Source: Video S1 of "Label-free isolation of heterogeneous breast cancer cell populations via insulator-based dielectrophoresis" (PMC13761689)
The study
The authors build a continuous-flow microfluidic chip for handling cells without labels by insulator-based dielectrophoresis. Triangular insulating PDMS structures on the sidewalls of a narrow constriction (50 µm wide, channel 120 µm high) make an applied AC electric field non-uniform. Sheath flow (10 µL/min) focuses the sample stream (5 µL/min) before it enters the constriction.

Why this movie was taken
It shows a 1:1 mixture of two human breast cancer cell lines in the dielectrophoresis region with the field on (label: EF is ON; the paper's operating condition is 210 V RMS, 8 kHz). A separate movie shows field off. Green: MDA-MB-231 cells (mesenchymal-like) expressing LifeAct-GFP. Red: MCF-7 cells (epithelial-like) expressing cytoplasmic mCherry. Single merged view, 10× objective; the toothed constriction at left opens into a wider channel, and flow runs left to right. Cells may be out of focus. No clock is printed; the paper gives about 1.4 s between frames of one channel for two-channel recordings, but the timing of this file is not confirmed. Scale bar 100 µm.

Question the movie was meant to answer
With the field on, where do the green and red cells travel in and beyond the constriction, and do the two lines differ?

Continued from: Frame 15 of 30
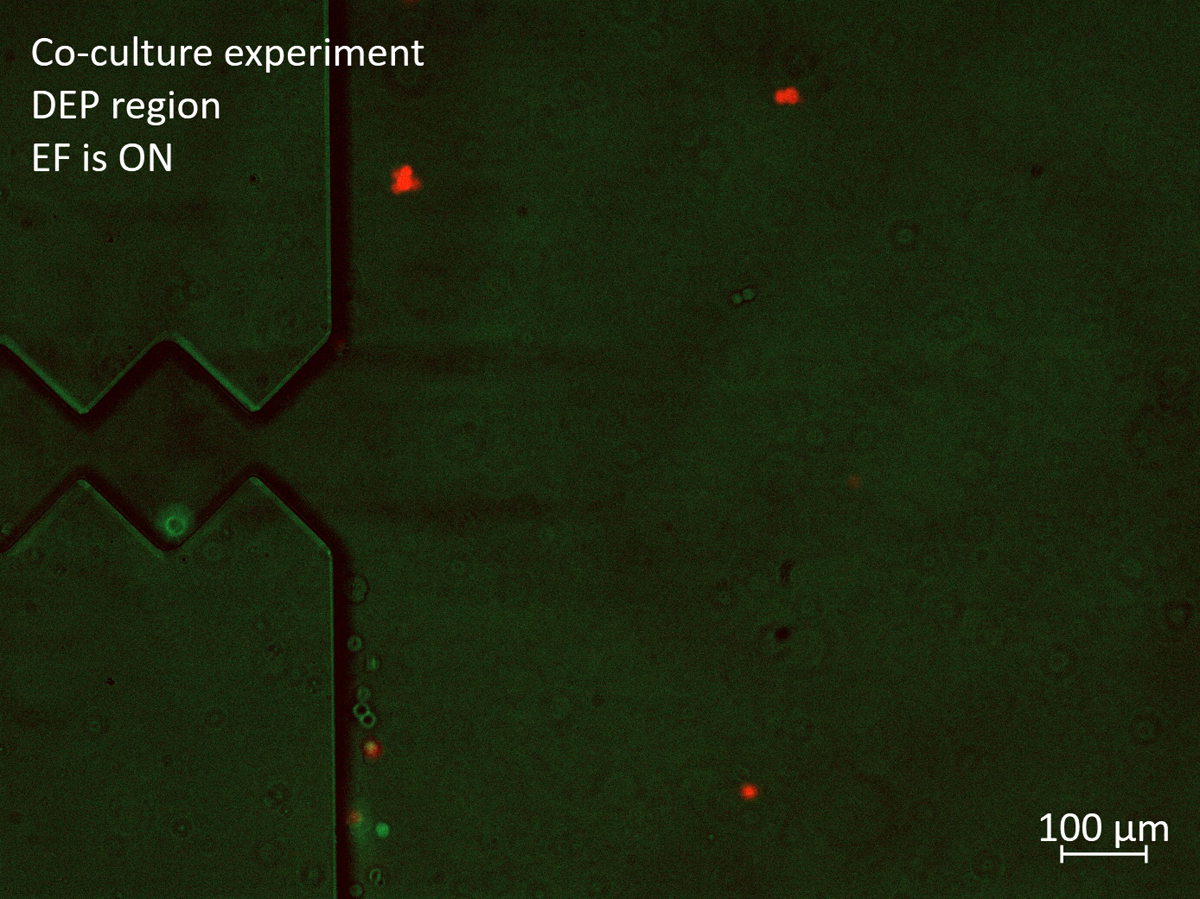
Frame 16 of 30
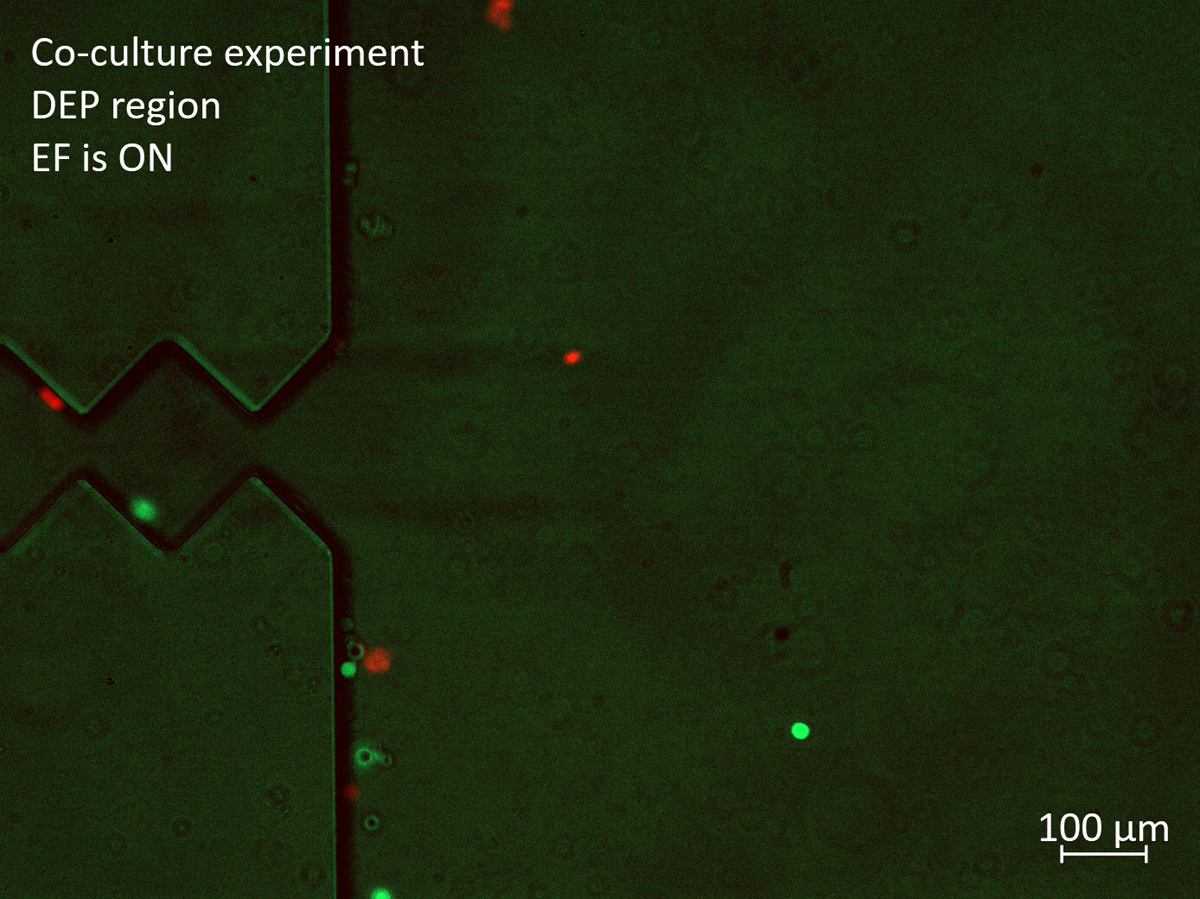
MDA-MB-231 cells again keep to one side while MCF-7 cells use both, as in the first frames. Every filled LifeAct-GFP cell lies on the lower side: in the recess, along the end wall, and one far out in the open channel, well off the axis. MCF-7 cells include a small one nearer the axis, a defocused clump far out on the upper side, and another by the lower end wall. The lone, widely displaced MDA-MB-231 cell shows that wide displacement does not require clumping.

In the recess, an MDA-MB-231 cell now sits slightly upstream of the last position, against the wall. It could be a replacement or one cell circling in a slow eddy. Opposite, an elongated MCF-7 cell or doublet hugs the wall just before a tip, so MCF-7 cells are not confined to the lee.

An off-centre sample stream could explain the MDA-MB-231 side only if the lines respond differently or enter unevenly. Uneven entry is likely: in the matched field-off movie both lines leave on the lower side, but farther downstream MDA-MB-231 cells lie more to that side than MCF-7 cells, so they probably start nearer the lower wall.

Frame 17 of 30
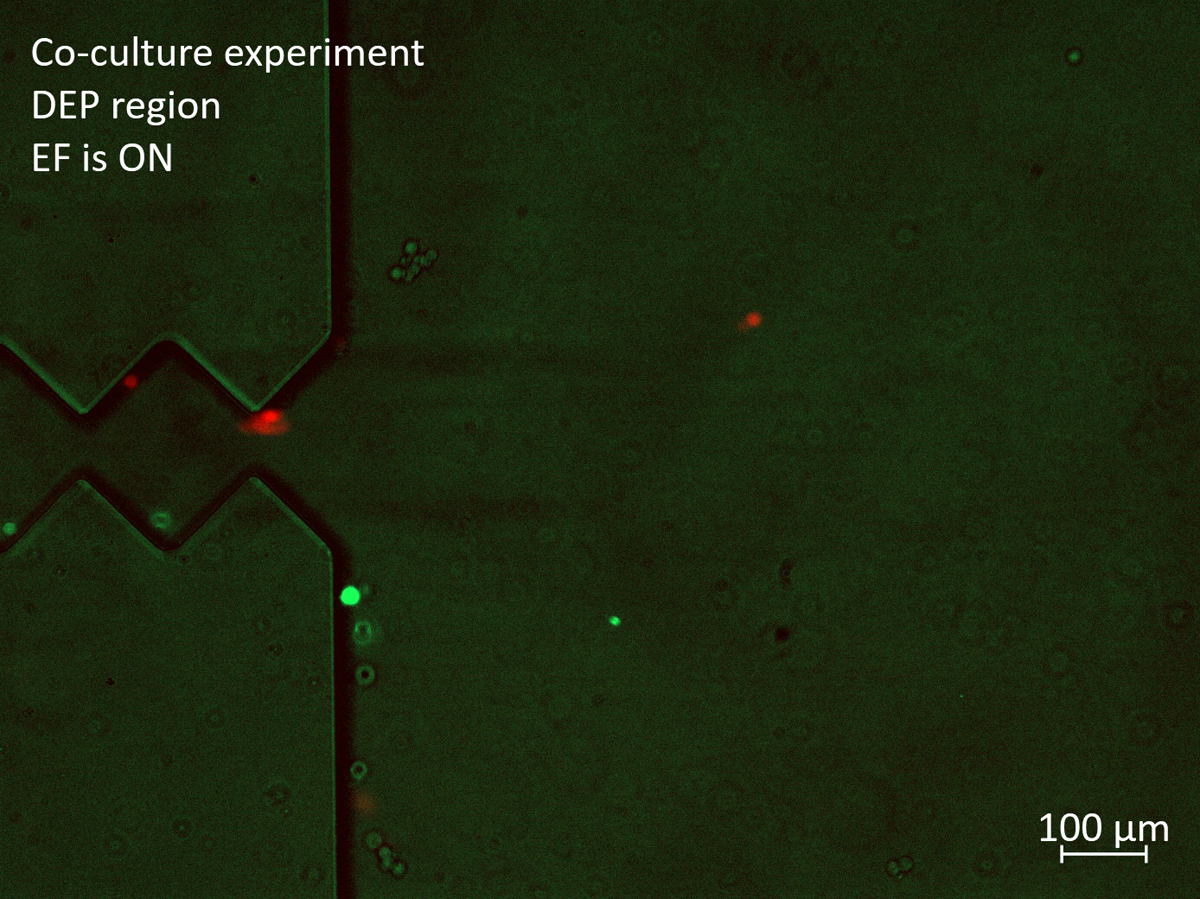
The two lines now separate most clearly by side, strengthening the bias I revived last frame. The securely filled MDA-MB-231 cells, one rounding the outlet corner and a dim one in the upstream recess, are both on the lower side, as is a small LifeAct-GFP-bright object in the open channel, perhaps a small cell or fragment. MCF-7 cells hold the upper wall of the constriction, and one is downstream on the upper side, but a faint, defocused one by the lower end wall keeps the split incomplete.

At the last upper tip, an MCF-7 group has a compact bright part against the tip and a blurred part stretched along the flow, so its cells probably differ in depth or speed. Its closeness to the strongest field gives no sign of strong repulsion and could reflect attraction, but the narrow throat also squeezes wall-side streamlines there. In the lower recess, a ring-like outline replaces the filled cell, so slow flow there still need not favour one line.

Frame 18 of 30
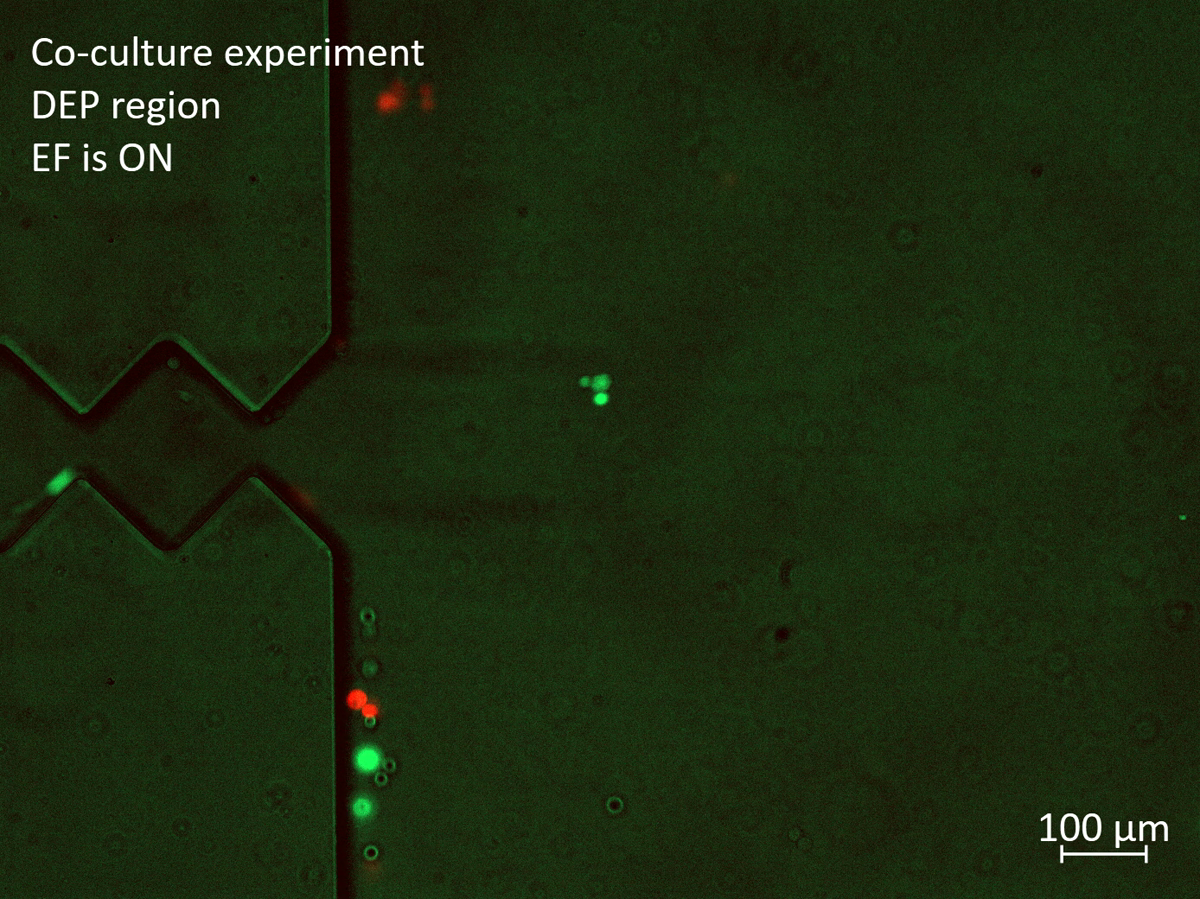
The side split I favoured last frame breaks down, as both lines are leaving by shared routes. An MDA-MB-231 cluster of about three travels just on the upper side of the axis, while an MCF-7 doublet lies directly above two filled MDA-MB-231 cells along the lower end wall, and a faint MCF-7 smear follows the wall past the last lower tip toward them. Other MCF-7 cells lie farther out on the upper side, so their wider spread remains possible, though MDA-MB-231 cells clearly also reach the walls.

The near-axis cluster argues again that larger aggregates are not always deflected more; its entry position probably matters too. In the constriction, an MDA-MB-231 cell is drawn out along the slope up to a lower tip with a faint tail, most likely motion blur as flow carries it out of the recess. It could be the dim cell seen there before. Any repulsion did not keep it away from this strong-field site.

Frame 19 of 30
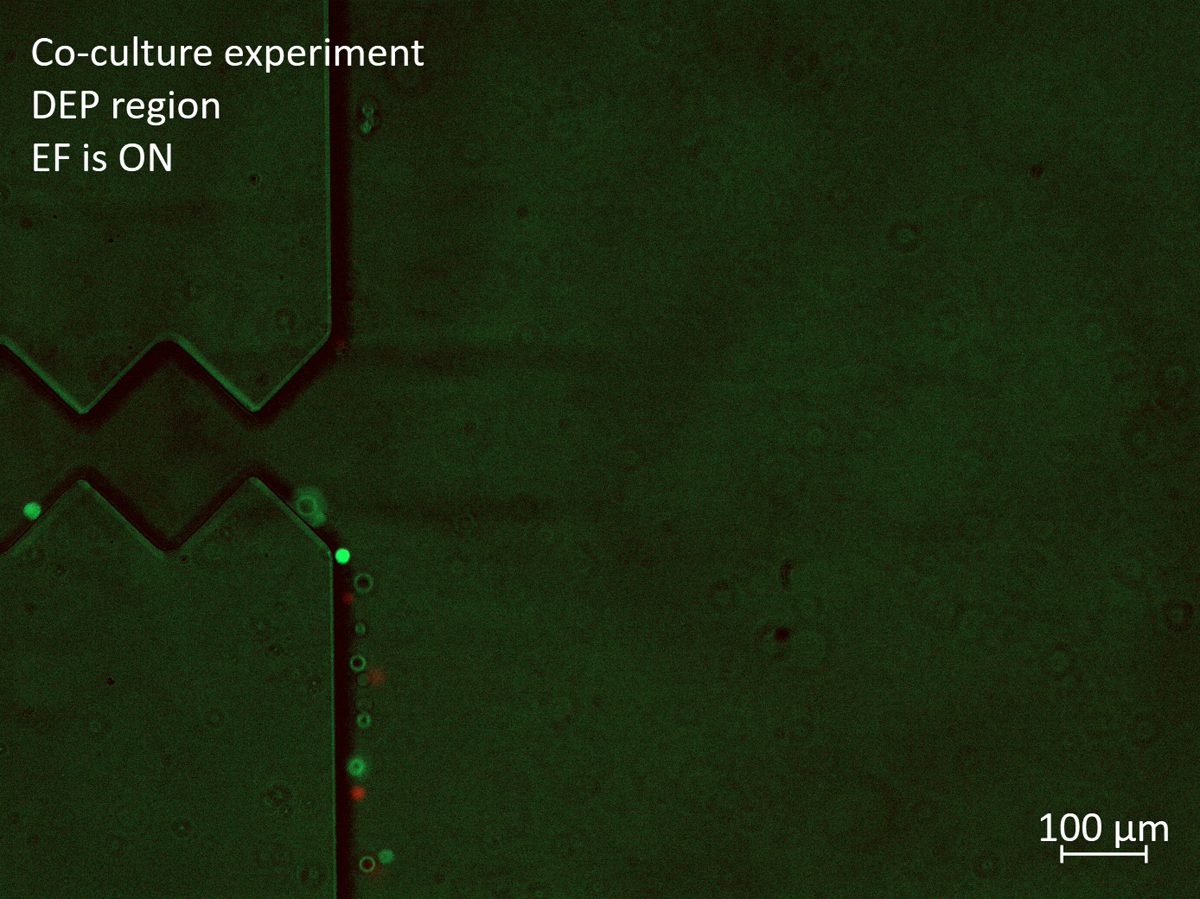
Cells of both lines are now leaving along the lower wall in near single file, so this route looks shared rather than specific to MDA-MB-231 cells. Sharp and defocused LifeAct-GFP cells follow the wall from the last lower tip round the outlet corner and down the end wall, where dim MCF-7 cells and unfilled outlines are interspersed among them. The MCF-7 doublet and the two bright MDA-MB-231 cells beneath it have been replaced, again arguing for transport rather than adhesion. No clearly labelled cell remains in the open channel, and only a faint, partly bright object lies by the upper end wall.

Still, every filled MDA-MB-231 cell is on the lower side. One sits in the upstream recess, round and sharp, slightly behind last frame's elongated cell. It is probably a slow newcomer, although recirculation is possible. Off-centre entry and a sideways force probably both act: in the matched field-off movie the stream is off-centre toward this side yet stays clear of the wall, so entry can choose the wall but only the field brings cells onto it.

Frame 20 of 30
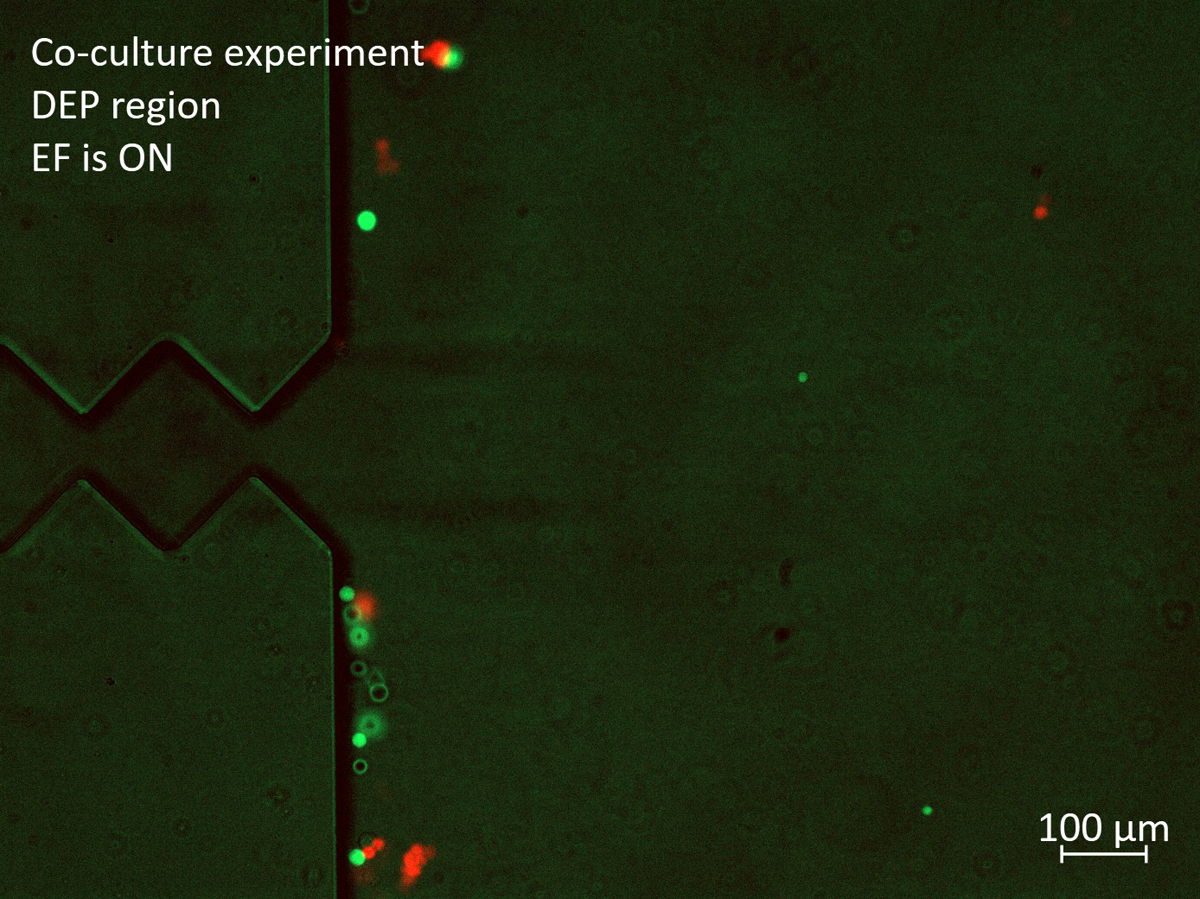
Both lines are now fanning out to both sides of the outlet, so the lower-side restriction of MDA-MB-231 cells noted last frame was temporary. A filled MDA-MB-231 cell lies beside the upper end wall, near a faint MCF-7 group, and farther out an MCF-7 and an MDA-MB-231 cell overlap. That pair may be a mixed aggregate, which would share one route whatever its lineage, or a chance overlap.

Along the lower end wall, single MDA-MB-231 cells stay close to the wall, while a compact MCF-7 clump travels farther from it. A clump's larger radius may keep it off the innermost streamlines, with or without dielectrophoresis; small MCF-7 cells still sit near the wall. Far downstream, an MCF-7 doublet lies well off the axis on the upper side. Two small LifeAct-GFP objects, perhaps small cells or fragments, are also in the open channel, one fairly near the axis and one far out on the lower side.

The constriction holds no clearly labelled cell: the MDA-MB-231 cell in the upstream recess has left, again arguing against lasting trapping.

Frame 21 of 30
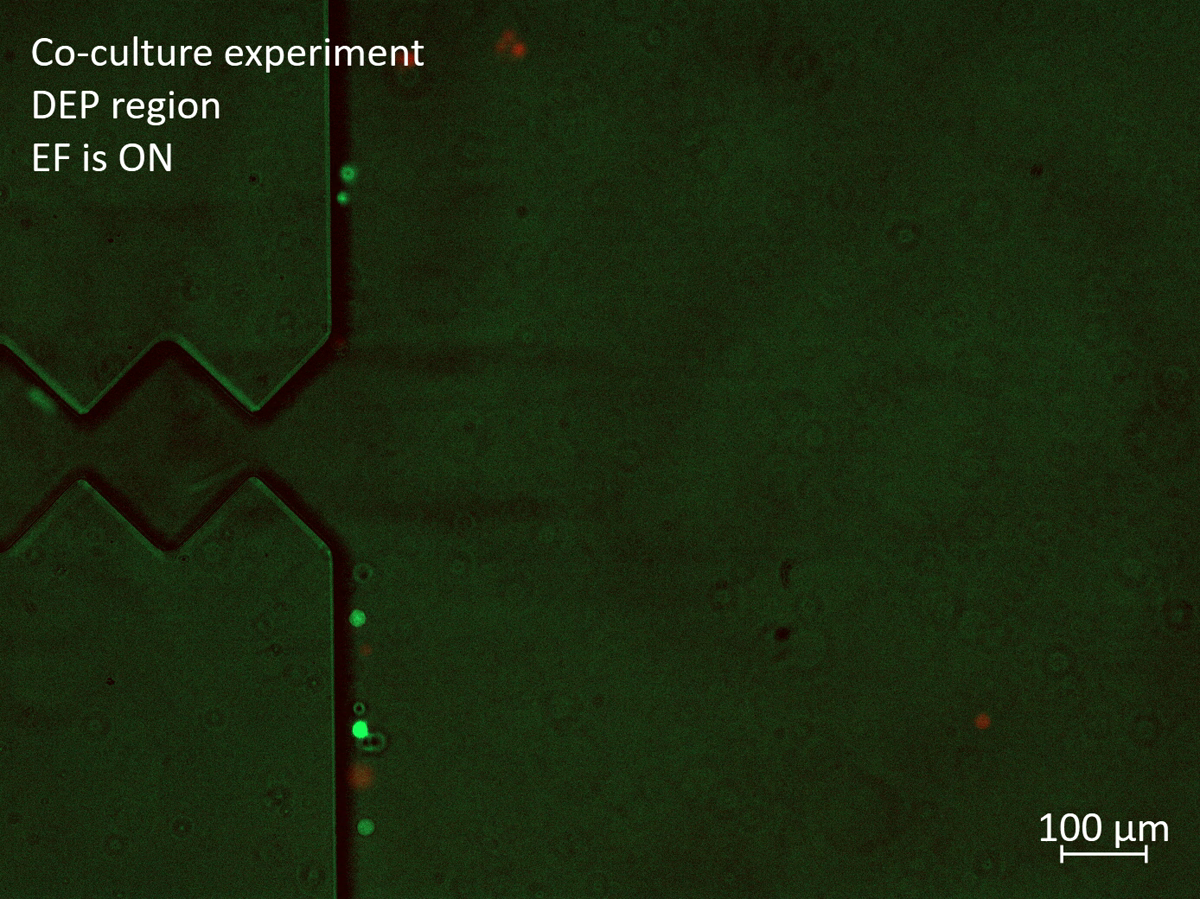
MDA-MB-231 cells are now following the walls on both sides of the outlet, so what looks consistent is how close to the wall they travel, not which side they take. Every filled LifeAct-GFP cell beyond the constriction lies along an end wall: two small ones above and three well-spaced ones below. MCF-7 cells are more spread out. A loose group of two or three is well clear of the upper end wall and a single cell is far downstream on the lower side, though faint or defocused ones also mingle with the lower MDA-MB-231 cells. That single cell shows that aggregation is not needed to leave the wall.

Upstream, an MDA-MB-231 cell blurs along the slope leading to an upper tip, so it is moving along that wall toward strong field, without evident repulsion. This path could feed the upper end wall. Since the matched field-off stream touches neither wall, cells on this path were probably drawn to it. Once there, a smaller radius would let MDA-MB-231 cells ride streamlines closer to the wall than MCF-7 groups can. A faint, longer streak at the last lower tip probably marks an unidentified cell accelerating through the throat.

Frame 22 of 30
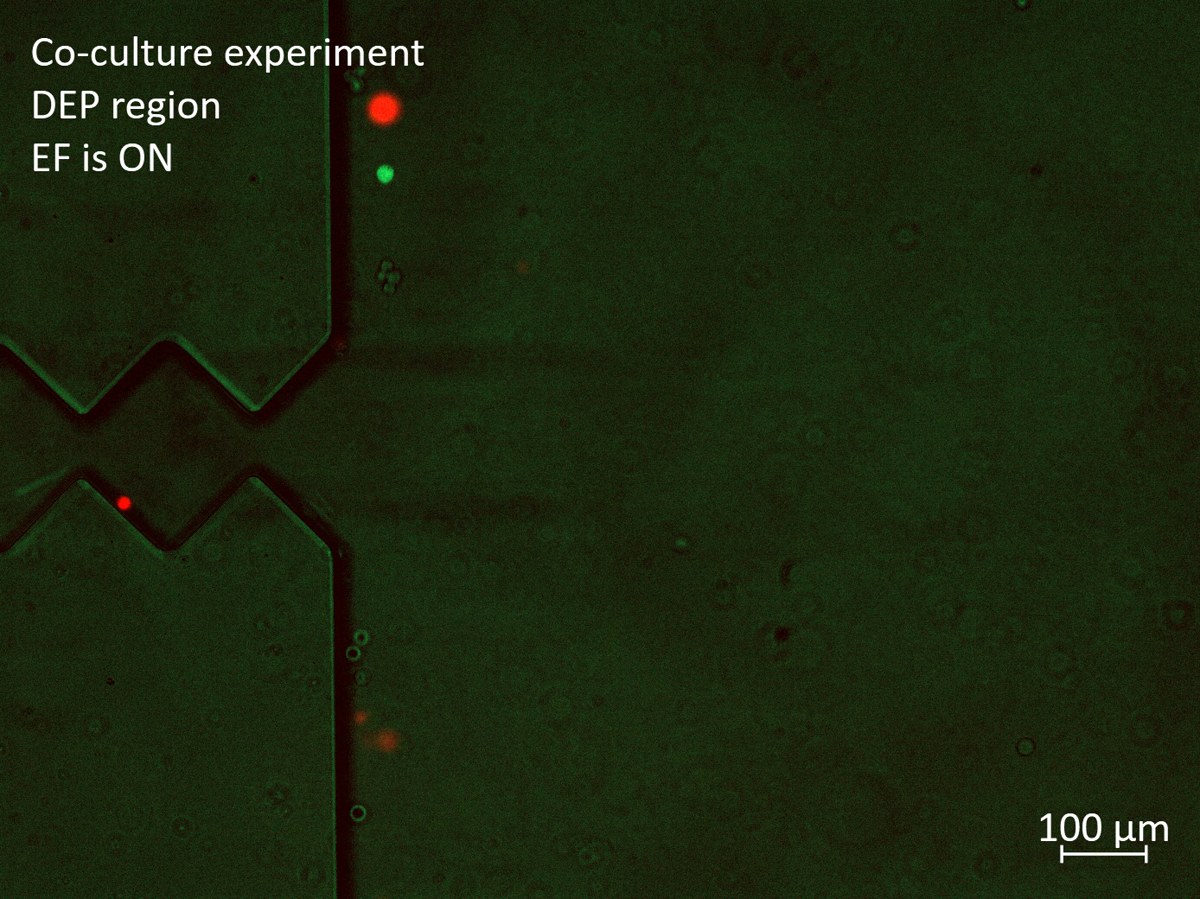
Cells of both lines are now sharing a path on the upper side, which weakens my idea that MDA-MB-231 cells stay closer to the wall. A filled MDA-MB-231 cell travels about as far from the upper end wall as a much larger MCF-7 object, with an unlabelled four-lobed cluster nearly in line behind them. Different sizes on one line suggest a common streamline, with neither lineage nor size alone setting the route. The MCF-7 object may be a very large cell or a defocused clump.

Every filled MDA-MB-231 cell seen last frame has gone, including the three along the lower wall, where dim MCF-7 cells and unfilled outlines now lie; this again favours continuous transport over adhesion.

A small, sharp MCF-7 cell sits just past the upstream lower tip, probably slowed in its lee. A faint streak climbing toward that tip probably marks a faster, unidentified cell, so position in the flow could explain this contrast without a difference in polarisation.

